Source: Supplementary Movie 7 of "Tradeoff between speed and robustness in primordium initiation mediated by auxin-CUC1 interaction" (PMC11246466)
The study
The authors live-image young Arabidopsis floral buds to ask how sepals, the outermost floral organs, are started at reproducible positions. Wild-type flowers make four evenly placed sepals; drmy1 mutant flowers make a variable number, unevenly placed. CUC1 is a transcription factor that specifies organ boundaries. The authors compare auxin signalling in wild type, a CUC1 overexpressor, cuc1, drmy1 and the drmy1 cuc1 double mutant.

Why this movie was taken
It is the drmy1 cuc1 double mutant in that set. One bud on a dissected inflorescence in culture is imaged by confocal microscopy. Left panel: the auxin signalling reporter DR5::3xVENUS-N7 alone (cyan, in nuclei; brighter means more auxin signalling). Right panel: the same signal merged with chlorophyll (magenta), which shows bud shape. Parts of neighbouring tissue may enter the view. Time points are 6 h apart; the printed clock runs from -18 h to 60 h, with 0 h the beginning of floral stage 2. Scale bar 25 µm.

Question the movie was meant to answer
Where in the bud is auxin signalling found when both DRMY1 and CUC1 are mutated, and how does its pattern change over time?

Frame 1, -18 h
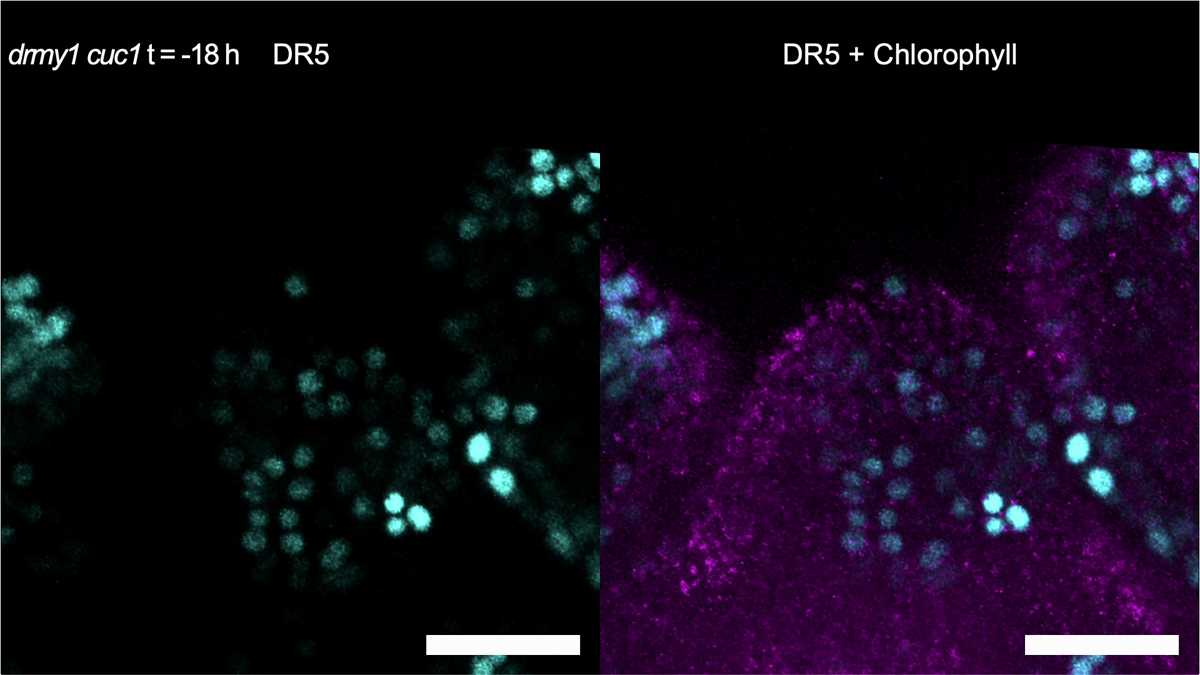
The bud is a young floral meristem, a dome of dividing cells at stage 1, 18 h before stage 2 begins, and it has not yet formed sepals. In such meristems, PIN transporters move auxin from cell to cell and concentrate it at certain sites. There, auxin response factors switch on genes that promote outgrowth, while CUC1 helps define the slower-growing boundaries between organs. Wild-type stage 1 buds also show DR5 patches that differ from bud to bud, and settle on four sepal maxima only during stage 2 (PMC12092670). drmy1 buds lose that regularity, and removing CUC1 as well tests whether the boundary factor contributes to the misplacement.

DR5 reports transcriptional response to auxin rather than auxin itself, and because VENUS must be made and lost, it lags behind rapid changes.

At this point the auxin response is patchy, as expected at stage 1, so the patchiness alone is not a mutant defect. The bud is seen obliquely, with inflorescence tissue on its inner side. Many nuclei scattered over the dome signal weakly, one at its outer margin stands out modestly, and a tight group of three on one flank, toward the inner side, is far brighter. This group could be an early local maximum or one of the chance patches; one time point cannot show which. The chlorophyll outline is smooth, without visible sepal bulges. Strongly responding cells on either side appear to belong to neighbouring tissue, and the bright pair near the junction cannot confidently be assigned to this bud.

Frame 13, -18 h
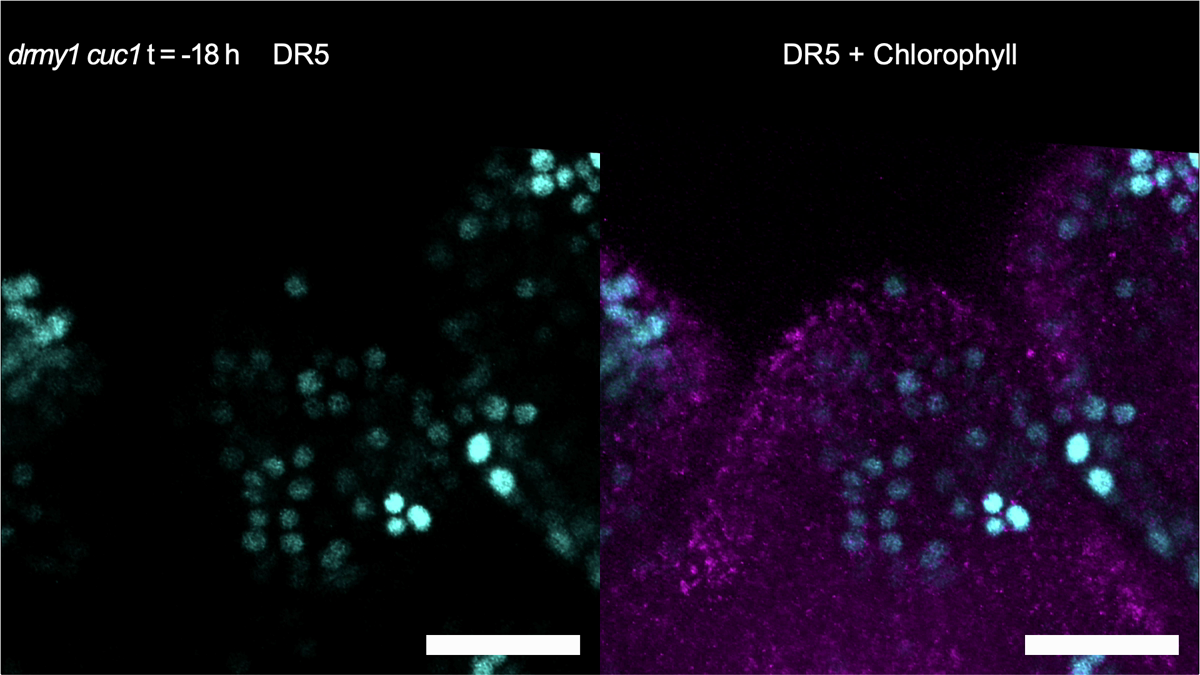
The bud has had no time to change: the clock still reads -18 h, and every responding nucleus, including the bright group of three on the flank, keeps its position and brightness. This is the same time point shown again, so the unchanged DR5 pattern is not evidence that auxin signalling is stable in the double mutant, and it leaves open whether the group of three is a lasting maximum. The next time point, 6 h on, will be the first real test. A maximum that PIN transport keeps feeding would probably hold its place or recruit neighbouring cells, whereas a passing response should fade as VENUS is lost, or as auxin is redirected elsewhere.

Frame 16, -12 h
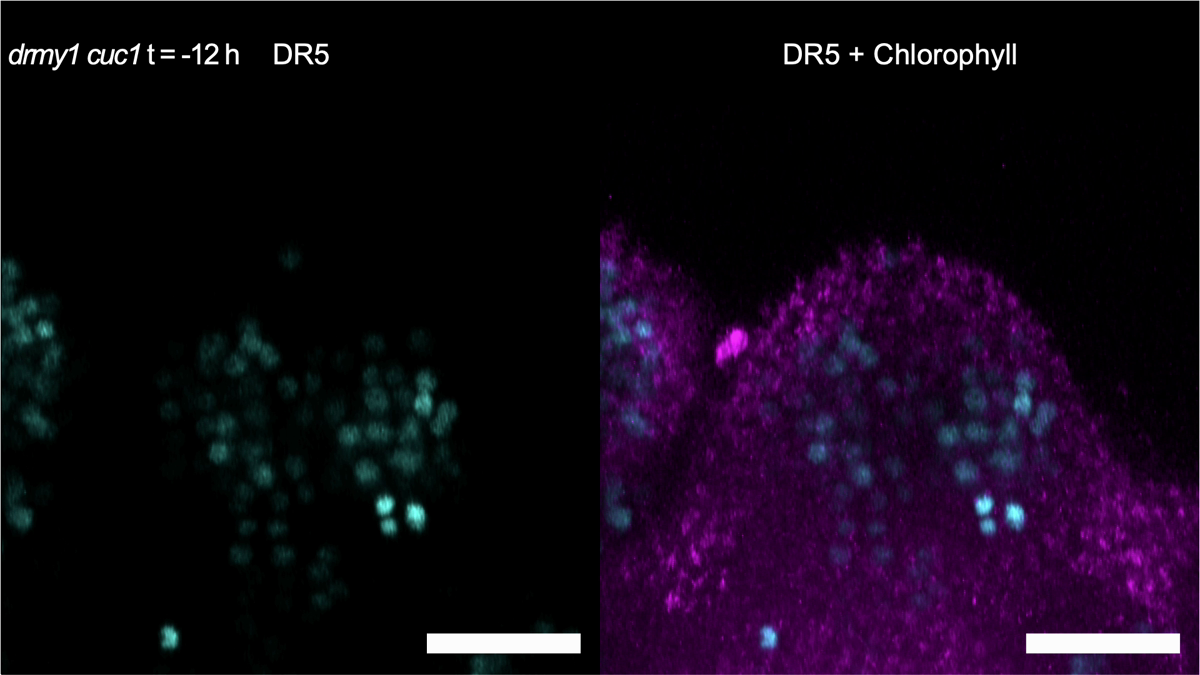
The double-mutant bud now shows auxin response in two broad, loosely bounded zones on opposite sides of the dome, with weaker signal between them. The change is a redistribution rather than a uniform dimming. On the flank above the group of three, moderately responding nuclei become about 50% brighter on average, and the opposite zone holds its level. Meanwhile the outer-margin cell falls to less than half its brightness, and the weak cells toward the inner side to about half. A general imaging change could not raise one region while lowering others.

The group of three persists as the strongest response on the bud, although one of its nuclei dims clearly, and it has recruited no equally bright neighbours. Persistence over 6 h argues against a very brief pulse, though stable VENUS could outlast the auxin input. The wide zones may mean that PIN transport is not yet focusing auxin into narrow maxima, but this movie does not show PIN. Part of the brighter zone may simply have been uncovered, because the neighbouring structure on that side is gone, probably dissected away. The bright junction pair disappeared with it and so probably belonged to that structure. The bud remains smooth, without sepal bulges.

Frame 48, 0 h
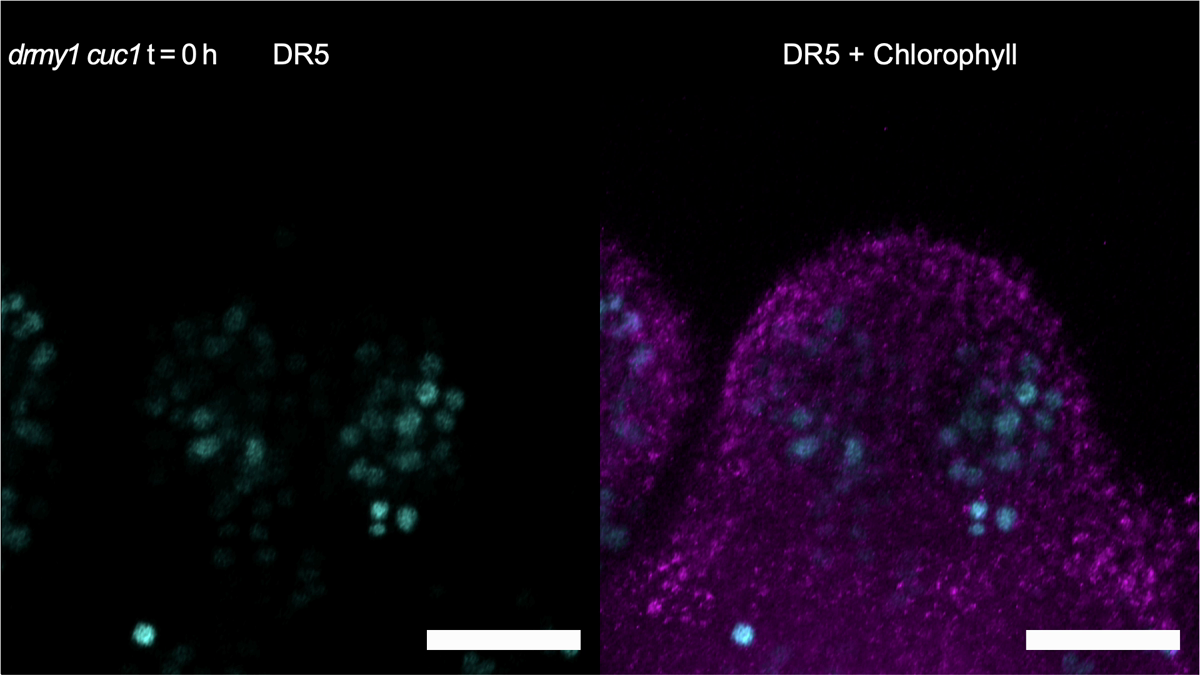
The double-mutant bud enters stage 2 with its auxin response separating into two opposite flank zones. Weak signal between them and at the outer margin has faded further. One zone remains a broad cluster of moderately to strongly responding cells. The other is dimmer and still diffuse, but a few cells at its lower inner edge now stand out as those nearer the outer side fade. Wild-type buds go through a similar step, as auxin perception in the inner-central region splits into two incipient lateral sepal sites at this stage (PMC12092670). Auxin may therefore be draining from the middle toward the flanks, or the cells between may be losing sensitivity. A bright nucleus in the tissue below the bud holds its level over the last 6 h while the bud's own nuclei dim, so imaging alone probably does not explain the fading.

The group of three has dimmed without recruiting equally bright neighbours, while a cell higher on the same flank now rivals it. It therefore looks less like the centre of a growing maximum, and may be carrying VENUS from earlier signalling.

Growth has made the dome rounder and steeper-sided, but no sepal bulges are visible, so neither zone can yet be tied to an organ.

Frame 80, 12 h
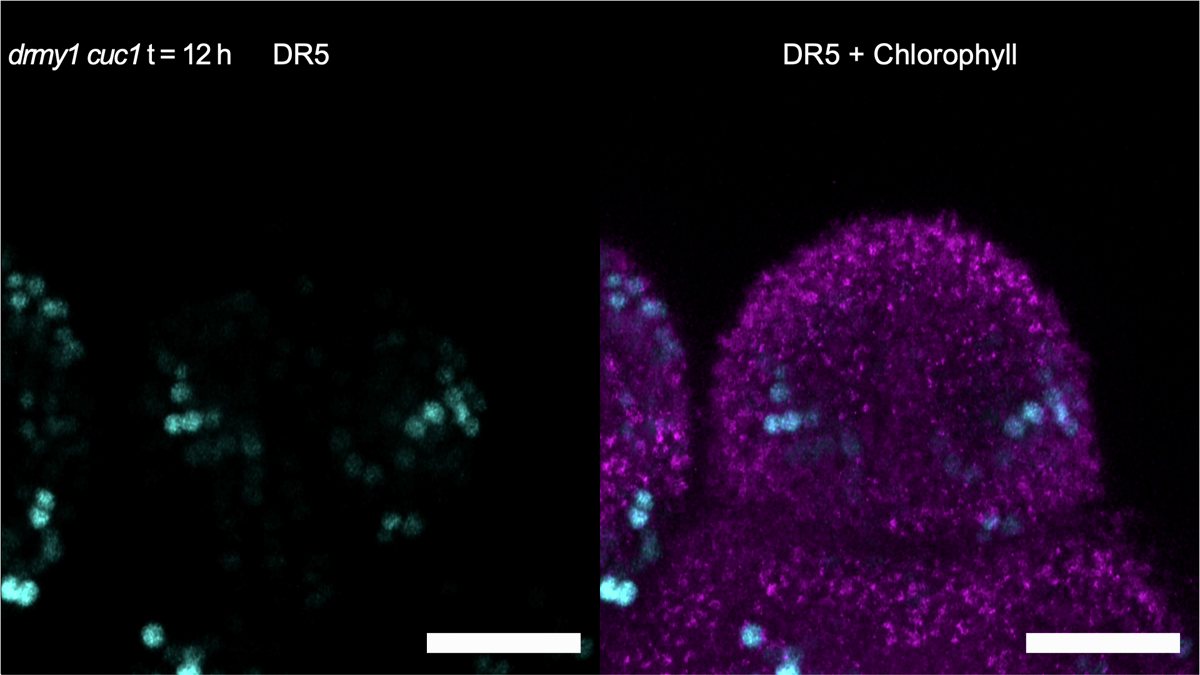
The double-mutant bud is now focusing its auxin response from two broad zones into small, sharply responding groups on opposite flanks. One zone had begun narrowing by 6 h and is now a short arc of cells near the bud edge. The other stayed diffuse until 6 h, then gained a bright pair with a weaker cell above it. Because surrounding nuclei faded as these cells brightened, a uniform imaging change cannot explain the pattern. PIN transport probably concentrates auxin there, so some focusing still occurs without DRMY1 and CUC1, though not in step on the two sides.

The inner cells that stood out at 0 h dimmed, so they were not the lasting centre of that zone; the strongest response now lies farther out. The original group of three has faded to about half its 0 h brightness or less, further weakening its case as a sepal maximum.

A crease now sets the rounded bud off from the inflorescence tissue on its inner side, and the fading group lies just on the bud's side of it. No sepal bulges are visible.

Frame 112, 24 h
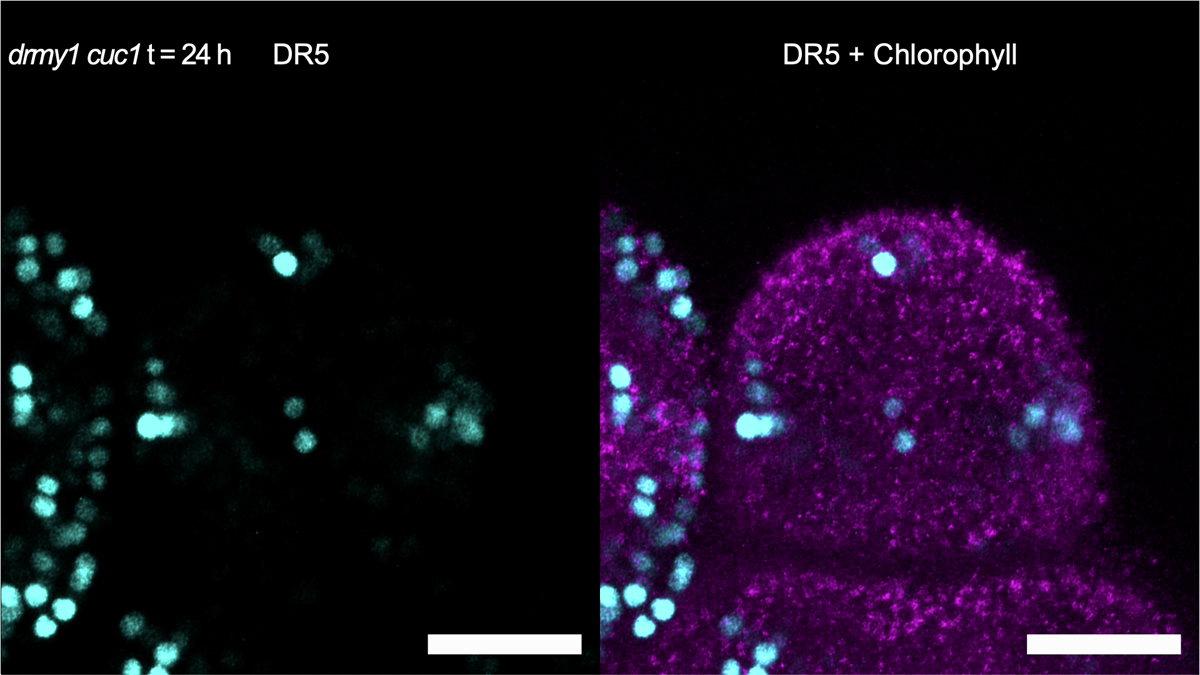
The double-mutant bud is adding new auxin response sites rather than only refining its two lateral ones. A single strongly responding cell appears between 12 and 18 h just inside the outer margin, where response had been almost absent, and by 24 h it has weaker neighbours, as expected if a new maximum is recruiting cells. One bright cell alone would be weak evidence, because DR5 fires partly at random from cell to cell in floral meristems (PMC12092670); the neighbours make a real site more likely. Two adjacent cells in the middle of the bud switch on DR5 only between 18 and 24 h, well in from the margins; they may be daughters of one division.

The lateral sites diverge: one sharpens into a very bright pair, while the other stays broader and weaker. Neighbouring tissue also brightens, but a general gain cannot explain this unevenness.

The original group of three, next to the crease, has nearly faded, leaving no strong inner maximum. No sepal bulges are visible.

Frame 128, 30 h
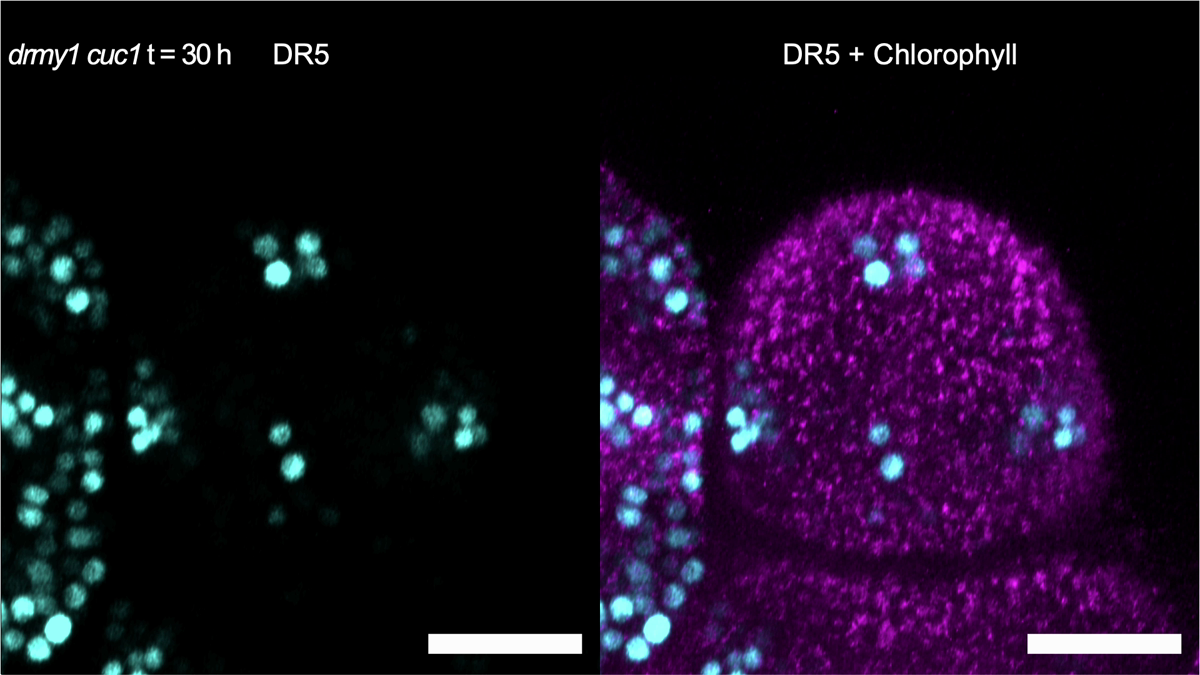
The double-mutant bud is consolidating its auxin response sites, while the first faint cells respond on its inner side. At the outer edge, the lone strong responder now sits in a compact group of four as its neighbours brighten, supporting recruitment to a growing maximum, probably through continued PIN-directed auxin supply. The lagging lateral site catches up: its hazy patch condenses into a few brighter nuclei. The opposite site stays strong but is now a tight cluster that appears pressed near the margin, where cell division may have rearranged the nuclei or the adjoining bud may hide part of the flank.

The two middle cells also brighten, so their response is not a brief flicker. They lie between the lateral sites, somewhat toward the inner side, and an oblique view could make an inner-flank site look central. Between them and the crease two weaker nuclei now respond; the clearer of them showed almost nothing at 24 h. They could be the first cells of an inner-flank site, although two weak nuclei could also be chance expression.

Response elsewhere stays low, so focusing continues without DRMY1 and CUC1, yet no sepal bulge is visible.

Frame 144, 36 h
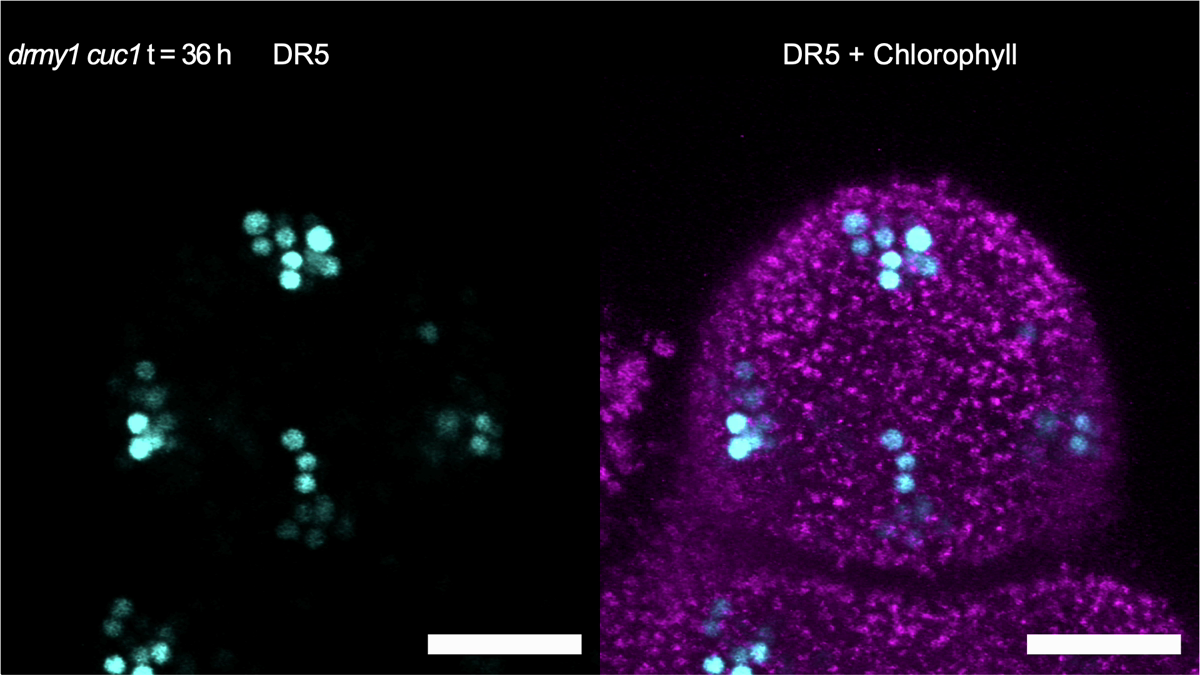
The double-mutant bud is enlarging its outer response site and building one on the inner side, leaving four separate regions of auxin response around the bud. The outer group grows from four to about seven nuclei. Its brightest large nucleus appears to have been replaced by two smaller, equally bright ones, probably daughters that inherited VENUS, so division as well as recruitment enlarges the group.

The lower middle cell likewise seems to have divided, giving a row of three, and several weak nuclei now respond between that row and the crease, where there were two. This inward spread strengthens the case for an inner-flank maximum, perhaps fed by PIN transport, although the row still reaches well into the bud.

The lateral sites remain unequal: one keeps its bright pair while the other dims. With the neighbouring bud apparently removed, flank tissue is visible beyond the bright pair, so this site does not lie at the very edge of the bud. One isolated cell, barely detectable at 30 h, now responds between the weaker lateral site and the outer group. No sepal bulge is clear.

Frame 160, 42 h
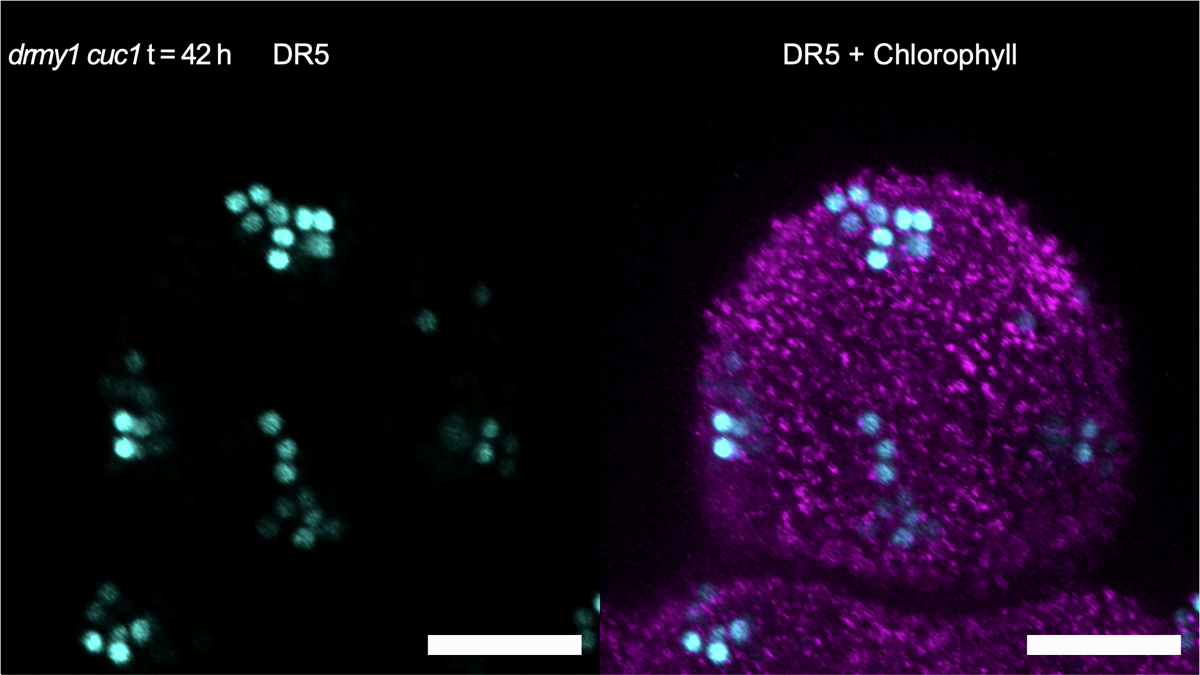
The double-mutant bud is maintaining its four auxin response regions, and the outer one now grows mainly by cell division. Its large, very bright nucleus is replaced by two smaller bright ones, and a moderate nucleus nearer the margin also seems to have become two. Those divisions would account for the rise from about seven nuclei to nine, so no new recruitment is needed. The daughters inherit VENUS, but their continued brightness probably also reflects ongoing auxin response.

On the inner side, the row of three keeps its order but dims slightly, while cells nearer the crease brighten, one clearly. Response is therefore shifting toward the inner flank, perhaps as auxin is redirected there, and the row may partly be retaining older VENUS.

One lateral pair stays very bright as its neighbours fade; the opposite site remains weak. Between that weak site and the outer group, a second isolated cell now responds faintly, too little to call a new maximum. The crease remains distinct, but no sepal bulge is clear.

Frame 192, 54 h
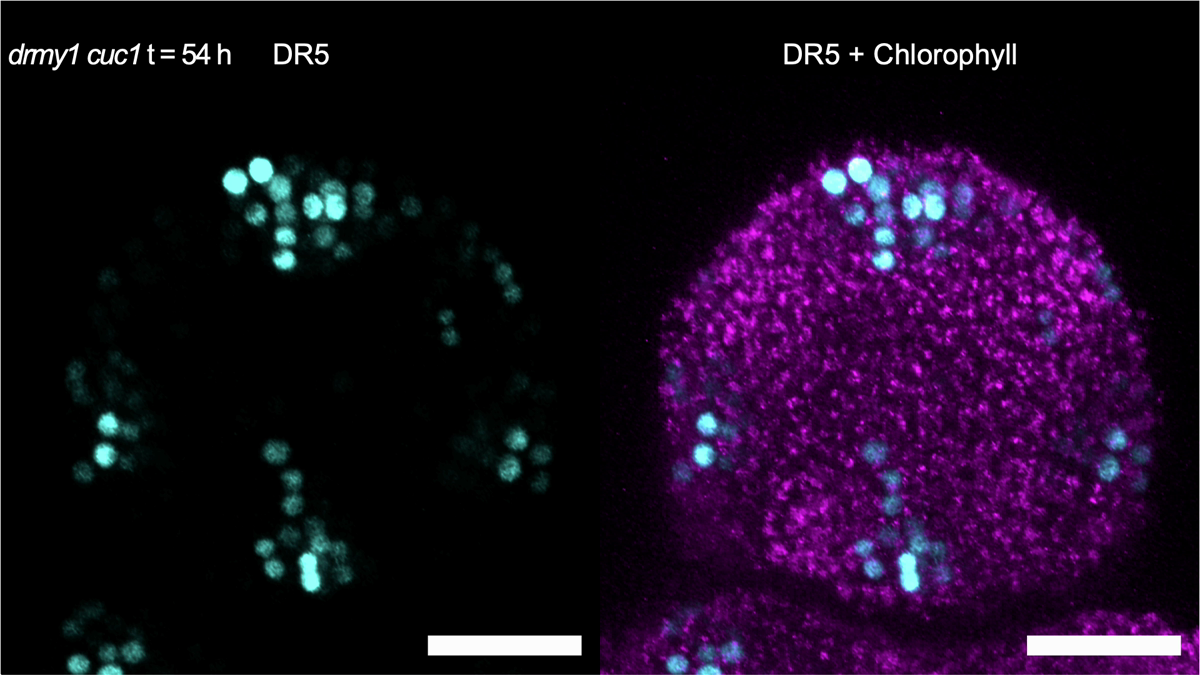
The double-mutant bud is concentrating its outer and inner auxin responses closer to the flanks while it widens from roughly 70 to 80 µm. In the outer group, two marginal nuclei brighten steadily to become the strongest, as several cells nearer the bud center dim. Weak responders also appear beside the group by 54 h, so recruitment has resumed alongside division.

On the inner side, a very bright pair near the crease appears between 48 and 54 h, probably daughters of one moderate cell. Inherited VENUS alone would not make them brighter than their parent, so auxin response has probably risen there. The row of three keeps fading, supporting an inner-flank maximum rather than a central one.

The lateral sites become less unequal as the weaker one brightens. Between it and the outer group, the two isolated cells each appear to have divided, and faint responders dot the margin; focusing is incomplete there, but no fifth strong maximum has formed. Sepal bulges remain unclear.

